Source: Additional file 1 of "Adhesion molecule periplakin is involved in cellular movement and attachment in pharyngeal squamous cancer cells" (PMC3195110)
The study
The authors use siRNA to lower periplakin (PPL), a plakin-family protein linked to the cytoskeleton and cell junctions, in the human pharyngeal squamous cancer line D562, and test growth, cell cycle, adhesion and migration.

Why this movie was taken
It is the control for an EDTA adhesion assay; Additional file 2 is the matching PPL siRNA movie. D562 cells transfected with control siRNA were grown to confluence in a glass-bottomed dish and EDTA (2.5 mM final) was added; the text describes a 1 h incubation at 37°C, then release from EDTA. Single panel, greyscale, with no fluorescent marker described. Stated timing is one frame every 5 min for 6 h, but the file has about 262 frames, more than that gives, so the real duration is unsure. It is also unsure exactly when EDTA was added or removed. No clock or scale bar is seen in the supplied frames.

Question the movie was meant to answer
How do the shape of control cells and their contacts with each other and with the dish behave over time in the EDTA assay?

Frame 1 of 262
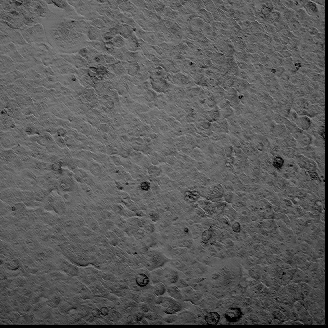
These D562 pharyngeal carcinoma cells form a confluent epithelial sheet, held together and to the glass by two sets of adhesions. In epithelia generally, E-cadherin and the desmosomal cadherins bind neighbouring cells in a calcium-dependent way and anchor inside to actin and keratin, while integrins, which need magnesium or calcium, grip the matrix on the dish. Periplakin is a plakin thought to help tie keratin filaments to junctions and the cell cortex; these control cells should still have it. EDTA chelates both ions, so it should weaken both kinds of adhesion and let cortical actomyosin tension pull cells apart and round them up. Releasing the cells should then test whether they can rebuild contacts and respread.

For now the sheet looks intact. Most cells are so flat and closely packed that, in this unlabelled view, refraction barely picks out their borders, and no widespread gaps or retraction are visible. A few unusually broad, thin cells with granular centres lie within it, well spread on the dish. The scattered round, strongly refracting cells are probably mitotic, dying or loosely attached on top; one frame cannot separate these. If EDTA is already present, it has not yet visibly broken up the sheet.

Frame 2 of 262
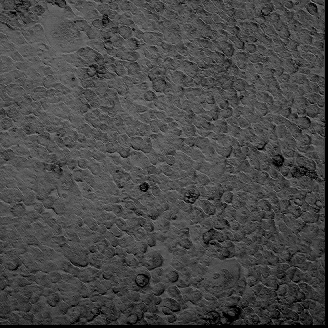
The cells are starting to draw in and round up, which fits EDTA now acting on the sheet. Across most of the layer, nearly invisible borders have become curved, shaded edges, so individual cells stand out as small domes. A dome refracts more at its margin than a flat cell does, so the cells have probably thickened as calcium loss weakened cadherin binding and cortical actomyosin pulled each cell inward. A focus shift could sharpen borders too, but some cells also show new dark, crescent-shaped edges, suggesting local separation.

The sheet has not come apart: neighbours remain packed, with no wide gaps, and the cells are still on the dish. The broad, thin cells stay spread, so matrix adhesion seems to be holding longer than cell–cell contact. Several small loose particles have gone while some of the strongly refracting round cells remain in place, perhaps because fluid was added between these frames.

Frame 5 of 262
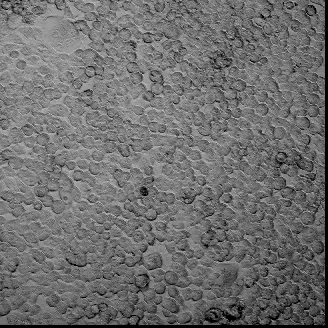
The sheet is now breaking into individual cells: neighbours are losing their grip on each other and contracting, each largely in place. Small gaps open beside cells that were already rounded, then spread through the layer, most markedly in the last step, leaving many separate domes with bare dish between them. These real gaps make a focus shift an inadequate explanation for the sharper borders seen earlier. The progression fits calcium loss disabling cadherins faster than cortical actomyosin relaxes, so tension once balanced across junctions now pulls each cell inward. Desmosomes may resist longer, which could explain why many cells still touch in clumps, but nothing here labels junctions.

Matrix grip is weakening but not lost, as most cells stay near their original sites rather than floating off. The broad, thin cell in the lower part of the sheet has drawn in its margin around its granular centre, while the other, near the top, remains largely spread, so spread cells are not equally resistant.

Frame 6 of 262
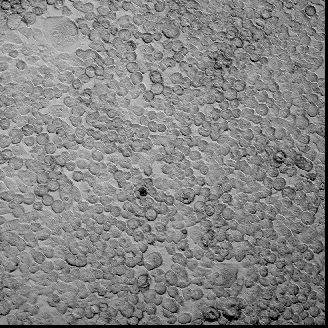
Dissociation continues, and the sheet's most resistant cells are now giving way too. The broad, thin cell near the top, still largely spread in the last note, has pulled in its margin: its once-faint border is now a smooth, dark arc around the granular centre, with paler, apparently bare dish beside it. A rim that thickens as it withdraws fits peripheral integrin adhesions letting go under actomyosin tension, perhaps later here because such a large cell has more contact with the dish. Loss of pull from its retracting neighbours could contribute.

Elsewhere the change is modest. On the right side, where cells were more tightly packed, more now stand as separate domes with slightly wider gaps, so loss of contact is catching up there. The whole field is brighter, so paler gaps alone are not evidence of separation. Most cells keep their positions and many still touch, suggesting residual dish adhesion and some remaining cell–cell attachment.

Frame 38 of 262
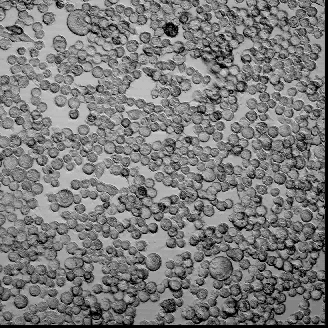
The cells finish rounding early in this interval, then spend the rest of it rearranging as loose clusters. Both broad, thin cells have contracted into large, nearly circular bodies by about frame 17, and the smaller cells have become beads with bare dish between them. This fits cortical tension winning once integrin and cadherin grip has failed: even the widest cells could not hold their spread margins.

After that, change is slower. Gaps merge and widen as cells shift into chains and darker, probably overlapping clumps. The large cell near the top creeps sideways until it touches a cluster, while the lower one barely moves, so attachment to the dish probably differs between cells. Clumping could reflect surviving desmosomes, contacts re-forming after EDTA release, or passive drift; these frames cannot separate them.

A few tapered, elongated cells beside the gaps may be starting to respread, or may never have fully rounded. There is no general respreading or sheet repair yet.

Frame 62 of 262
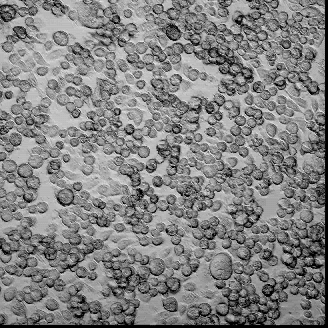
Some cells are regaining their grip on the dish and respreading, so the system has turned from detachment toward recovery. From about frame 44, thin, faint, elongated cells appear near the right edge, then in patches on the left and in the lower gaps; by now they floor many gaps, while others are still bare glass. This is what integrins binding matrix again and actin-driven protrusion would produce, and needs free divalent cations. No jolt, sweep of loose cells or field shift marks a change of medium, so the return of cations is inferred; it could be gradual.

The large cell near the top stretches from about frame 44 into an elongated body partly outside the view, with one long, dark, taut edge, rounds that edge again by about frame 56–59, and only now begins to pale. It is probably pulling on new adhesions. The lower large cell only turns oval.

Recovery is uneven. Most cells are still round, and many gather into darker, thicker clumps, some apparently over flattened cells. Renewed cadherin binding could hold these clumps together, but drifting loose cells could also pile up. The spread patches do not yet form a continuous sheet, so dish adhesion is visibly returning ahead of epithelial repair.

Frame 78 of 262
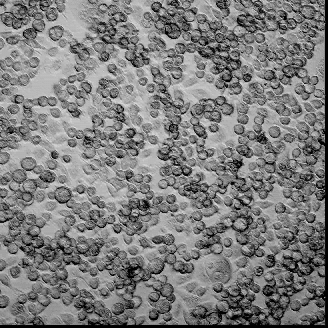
Respreading continues, now including the lower large cell, which was only oval in the last note. From about frame 65 its crisp margin fades, and by frame 78 it has a thin, pale skirt around a granular centre. A rim that thins as it widens fits integrins re-engaging matrix while actin-driven protrusion pushes the edge outward. This cell rounded before its top counterpart and is respreading later, so recovery doesn't simply retrace the order of loss.

Smaller flat cells also gain ground: in the upper central gap and the left-hand patches, more faint, elongated or angular cells occupy the glass, some changing outline between frames, as spreading or migrating cells do.

Most cells remain round, shifting in chains and clumps that repeatedly rearrange, so many of their contacts are probably still weak. Some lie over flattened cells, where, as a guess, they cannot reach matrix until space opens. Other large cells, such as one at left, stay round. There is still no continuous sheet.

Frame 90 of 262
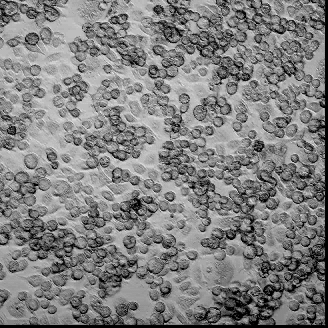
Respreading now reaches cells that had resisted it. Of the large round cells at left, one softens its dark margin from about frame 82, turns oval, and by frame 90 is a pale, granular patch almost level with the flat cells around it. Its neighbour just above is still round. The lower large cell's thin skirt widens further around its granular centre, as expected if new integrin adhesions hold each advance of an actin-driven edge. Cells with the same recent history thus regain their grip at different times, perhaps because they differ in when they touch free matrix.

The still-round cells keep shifting but gather into more compact groups, notably left of centre and at lower right, while flat cells are exposed between them. Strengthening cadherin contacts would produce this, but so would flattened cells sweeping loose ones together as they move. The clumps still look piled rather than flattened into epithelium, so the sheet is not yet rebuilt.

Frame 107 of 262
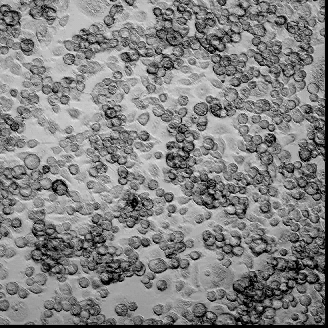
The cells are sorting further into two states: flat cells holding the dish, and round cells drawn into compact clumps. On the right, a loose network of round cells breaks up, with one group pulling away from the mass above and leaving flat cells exposed between them; the clumps at lower left and centre also tighten. Round cells that move together probably adhere to each other, which fits cadherin contacts strengthening, although flat cells crawling beneath could also carry them.

Grip on the dish can be lost again. The large cell at left that had become a pale patch by frame 90 raises a dark, curved edge by about frame 96 and contracts into a thick, round body with a short tail, so its spreading was not stable. Its young adhesions may have failed under actomyosin tension; mitotic rounding or injury is also possible. The round neighbour above it still hasn't spread, while the lower large cell stays flat. Clumps remain piled, with no continuous sheet.

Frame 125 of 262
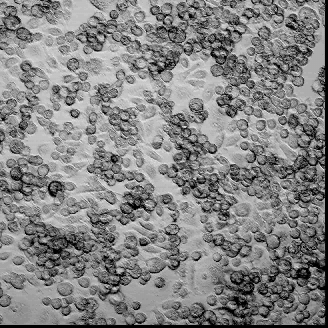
The flat cells are now behaving as an active, crawling population, while the round cells above them remain in loosely held aggregates. In the upper central gap, left of centre and beside the right-hand clumps, flat cells have become more angular or spindle-shaped; one on the right goes from oval to a tapered cell over about frames 113–125. Polarised actin protrusion against renewed integrin adhesions would produce this.

The central clumps lengthen and join into a slanting band, but their cells keep changing places and the lower part becomes less piled up. This weakens the idea of steadily tightening clumps: contacts seem strong enough to hold groups together yet weak enough to let cells slide, though crawling cells beneath may also be moving them.

Dish grip remains uneven. The lower large cell stays flat and the contracted one at left stays round, while a large granular cell at the right edge gives way to bare glass beside a dark, thick mass, probably by retracting. The epithelium is still not rebuilt.

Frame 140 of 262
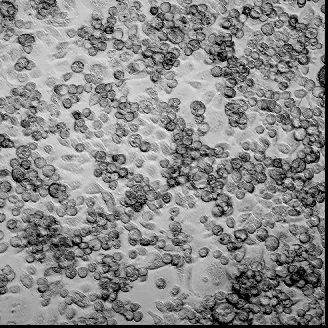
Some round-cell groups are now pulling into compact aggregates, which makes cell–cell adhesion a stronger explanation for the clumping. The lower tail of the central band draws into a small tight ball, clear by about frame 135 and nearly separate by frame 140, while a loose chain to its upper right contracts into a similar cluster. Drift alone would not readily round up a group. Recovering cadherin contacts, tightened by cortical tension, probably do, though flat cells pulling beneath could help. Compaction isn't uniform: the lower-left mass becomes more open.

Below the central band, flat cells come to abut along angular borders, forming a small cobblestone patch. This may be early epithelial repair, but touching borders don't prove mature junctions.

Dish grip keeps improving unevenly. The lower large cell now shows a broad, clear spread around its granular centre, and cells move into the bare glass near the upper right edge. The contracted cell at left remains round, and most clumps are still piled.

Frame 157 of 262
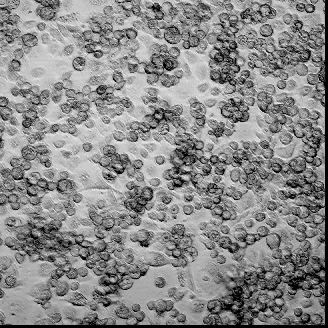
Round cells are gathering into separate clusters, but their bonds still give way. Above the central band, scattered cells and a chain draw together from about frame 149 into a compact knot that is separate from the band by frame 157. A rosette and a small ball form to its right, leaving flat cells exposed between them. Recovering cadherin contacts and cortical tension probably drive this, with crawling cells beneath possibly helping to carry groups together. The tight ball that left the band's lower tail loosens after about frame 151, so its compaction, noted last time, didn't show lasting adhesion.

Matrix grip supports wider spreading at left, where a broad flat cell develops a long, taut, curved edge, as expected when actomyosin pulls between anchored points. The lower large cell stays spread as the neighbouring clump shifts over its margin. The contracted cell at left remains round, and the small cobblestone patch gives way to less regular, partly elongated flat cells, so it was not yet a stable epithelium.

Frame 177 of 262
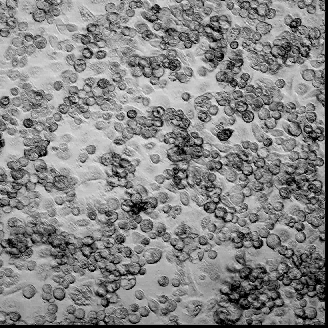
Individual bodies and small groups are rounding up, while larger groups still come apart. The small spiky object right of the central band loses its points from about frame 166–168 and becomes a compact round body, very dark by frame 177, with flat cells exposed around it. It is only about a third wider than an ordinary rounded cell, so it may be one large cell pulling in its processes or a few tightly packed cells. Cortical actomyosin could do either, and a dying cell could look similar, so it says little about cadherin strength. Left of centre, by contrast, several distinguishable round cells gather around a dark, star-like core from about frame 169. In other epithelial aggregates cadherin contacts and cortical tension draw cells together this way, though stacking also darkens a group.

Elsewhere, the knot above the band stretches into an arching chain from about frame 167, and the rosette opens and joins neighbouring cells, so neither shape was lasting. Flat cells pulling from beneath may outcompete weak contacts.

Dish grip also remains mixed: the lower large cell stays spread, but a tapered cell to its left draws in and rounds up. Most round cells remain piled, with no continuous sheet.

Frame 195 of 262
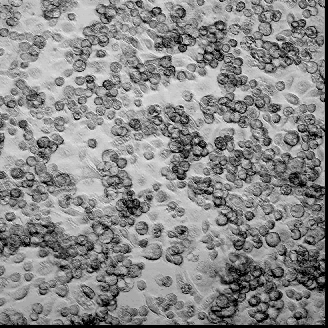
Piled groups keep loosening and regrouping, but the most compact bodies do not break up. The dark body right of the central band keeps a single round outline throughout; it lightens somewhat from about frame 190 to 195 as one or two smaller cells come to lie against it. The star-like knot left of centre darkens until about frame 184 and then lightens only partly by frame 190, so the round cells around its core are easier to tell apart. Less overlap between stacked cells could explain that as well as looser bonds, so neither case shows cadherin contacts failing.

Larger piles do change their arrangement: the lower-right clump opens, while the central band's lower part breaks into smaller groups, exposing more flat cells. Pull from crawling cells beneath, or cells rolling off the stack, probably shifts contacts too weak to hold a shape. The lower large cell stays spread and the contracted one at left stays round. Matrix grip thus remains more durable than clump structure, and the sheet is still not rebuilt.

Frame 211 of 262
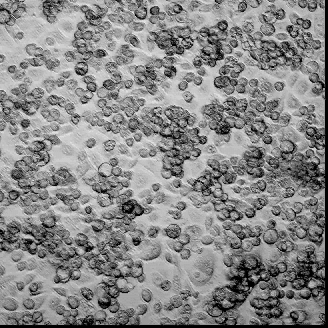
Groups draw together again, while one cell's grip on the dish begins to slip. The compact body right of the central band, dark again by about frame 198, touches the group above from about frame 201 and is pressed against it by frame 211, leaving flat cells exposed below. The central band draws into a thicker column, the knot left of centre shrinks to a smaller dark one, and the lower-right clump tightens. Weak cadherin adhesion plus cortical tension would gather cells like this, with flat cells beneath probably carrying groups into contact.

The lower large cell starts to contract: from about frame 199–205 its edge toward the clump and its lower margin sharpen into a dark arc, and by frame 211 its granular part looks thicker. A margin that thickens as it sharpens fits actomyosin tension beginning to outpull peripheral matrix adhesions, though the cell is still attached. Left of centre, a large pale cell becomes a clear, thin-rimmed sphere by about frame 207 once a small cell lying over it moves aside, possibly a swollen cell or a large bleb. The sheet is still not rebuilt.

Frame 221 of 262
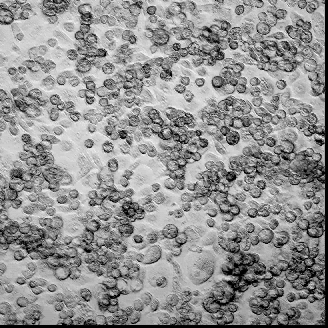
Cell–cell contacts are made and lost without settling into a fixed arrangement. The compact body right of the central band moves clear of the group above and is a smooth, round sphere by about frame 216, holding that form to 221 as the group loosens. It is about the same size as before the contact, a little wider than an ordinary rounded cell, so touching the group did not merge it; it may be one large cell or a few tightly joined ones. A similar ball stands out near the top as its surrounding clump disperses. Meanwhile the dark knot left of centre relaxes into a rosette, and a piled group on the right stretches into a loose band.

Flat cells probably drive some of this reshuffling: beside the central band one shows a long, taut edge around frames 214–218, so anchored cells are pulling there. The clear sphere left of centre stays crisp until about frame 215, then by 217 is a faint, shrunken remnant; so quick a loss suits collapse or rupture better than spreading. The lower large cell continues to contract, its margin now closing into a sharp oval, yet it remains attached. There is still no continuous sheet.

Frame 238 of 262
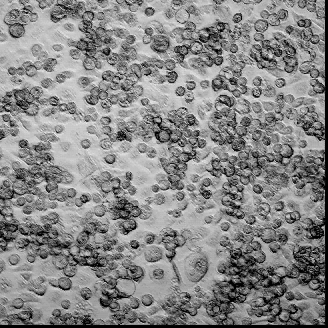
Round cells gather and separate while the compact body among them keeps its own outline. The smooth sphere right of the central band pales gradually and gains neighbours on its flanks, but remains a distinct round body through frame 238; it is crowded by neighbouring cells, not visibly absorbed. The groups above and below it have by then joined into a loose, branching column. A second dark body beneath, about the width of one cell, stays distinct until about frame 232 and is then lost among the others. The lower-right mass also broadens after about frame 229. Weak cadherin contacts probably re-form as crawling cells beneath bring groups together, then slip under load.

Tension is suggested between the two large flat cells near the bottom: a beaded strand becomes a straight, dark, tapered process leading from the small cluster above, probably a cell stretched between attachments. The lower large cell's oval outline shrinks slightly around a ringed centre, continuing its contraction, yet it stays attached. At lower left, a clear, thin-rimmed sphere widens between about frames 228 and 234 to nearly twice the width of its round neighbours, perhaps a swelling cell or a large bleb. Flat cells persist beneath piled round cells, with no rebuilt sheet.

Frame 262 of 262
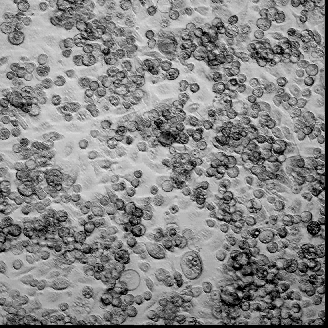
The control cells end the movie with working but incomplete adhesion: flat cells grip the dish and crawl, while many round cells still sit in shifting piles instead of an epithelium. The stretched process in the last note loses its link to the cluster by about frame 245, carrying a small round cell at its freed end, then shortens step by step over about the next ten frames into a compact dark body. The upper attachment fails first, but there is no quick snap back, so slow actomyosin retraction explains the shortening better than release of stored tension.

The lower large cell keeps contracting: its oval is roughly a quarter narrower than at frame 221 and darker-rimmed around a coarsely granular centre, so actomyosin is probably outpulling its matrix adhesions, though stress or injury could contribute. The clear sphere at lower left persists, about twice as wide as the round cells beside it, which fits a lasting swollen cell or bleb and suggests some cells are damaged. Above the central band, by contrast, flat cells show long, taut edges, as anchored cells would.

Round-cell contacts remain changeable. The clump left of the lower centre tightens until about frame 246, then opens into a chain, while the branching column breaks up and denser groups form beside it. Cadherin recovery remains an inference, and integrity of the sheet has not returned.

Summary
D562 cells hold a sheet together through two adhesion systems that depend on divalent cations: cadherin-based cell–cell contacts and integrin grip on the dish. Cortical actomyosin pulls against both; in HeLa cells, rounding during EDTA detachment depends on ROCK [PMC10165398]. The sheet is intact at frame 1, individual cells dome by frame 2, and gaps spread by frame 5. Even the two broadest cells are round by about frame 17, as expected if EDTA disables both systems. Cells begin to flatten from about frame 44, and flat cells floor many, not all, gaps by frame 62. From then to frame 262, flat cells crawl while many round cells form piles that gather and loosen without rebuilding the sheet.

Real time stays uncertain. At 5 min per frame, gaps spread by about 20 min, rounding takes about 80 min, respreading starts near 3.6 h and the movie lasts about 22 h. If it lasts 6 h, respreading starts near 1 h. I lean toward the first: the paper's control migration movie has 290 frames, matching its stated 24 h at 5 min, cells there change by a similar amount per frame, and the PPL siRNA EDTA movie has 300 frames, so both EDTA movies could last 6 h only with different intervals. No clock confirms it. No visible disturbance marks EDTA removal near the start of respreading.

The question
The movie answers this partly. Control cells lose their contacts and round up (frames 2–17), mostly staying near their original sites, so some dish attachment or simple settling holds them. They sit as separate beads and loose clusters by frame 38. Matrix grip returns unevenly from frames 44–62 and supports crawling by frame 125, but some cells later lose it. Cell–cell contact returns only as changeable clumps, with a brief cobblestone patch at frame 140; frames 195 and 262 show no continuous sheet. Uncertain EDTA timing and absent junction markers prevent exact rates or proof of cadherin recovery. In the matching PPL siRNA movie the sheet also breaks up and rounds, but nearly all cells stay round to its last frame, with only rare spindle-shaped ones. That fits poorer re-adhesion without periplakin, but it is one field per condition.

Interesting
1. Cells from one sheet split into flat crawlers and persistently round, piled cells (frames 62–262). The split is clear; its cause is not. Round cells may lack free matrix, or be damaged. Replating them sparsely with a viability dye would separate these.

2. A compact body right of the central band rounds up at frames 166–177 and keeps one outline to about frame 238, while smaller neighbours and whole groups touch it and move away. It is only about a third wider than an ordinary rounded cell, so it may be one large cell, a cell inside another, or a few tightly joined cells. Its persistence is clear; its identity is a guess. Round cells thus touch often without being built into tissue. E-cadherin blocking antibody and confocal imaging with membrane and junction markers would test this.

3. Several very large cells respread or lie spread and later lose their grip: one at left contracts at frames 94–107, one at the right edge collapses between frames 119 and 123, and the lower one, respread from about frame 65, contracts from about frame 199–205 into an oval with a coarsely granular, ringed centre at frame 262. They may be polyploid, senescent or stressed cells that cannot sustain their adhesions. Clear spheres, one collapsing at frames 215–217 and another widening at 228–234, also hint at damage in some cells. The retractions are clear; the cause is a guess. DNA content, senescence and death markers, with paxillin imaging, would help.

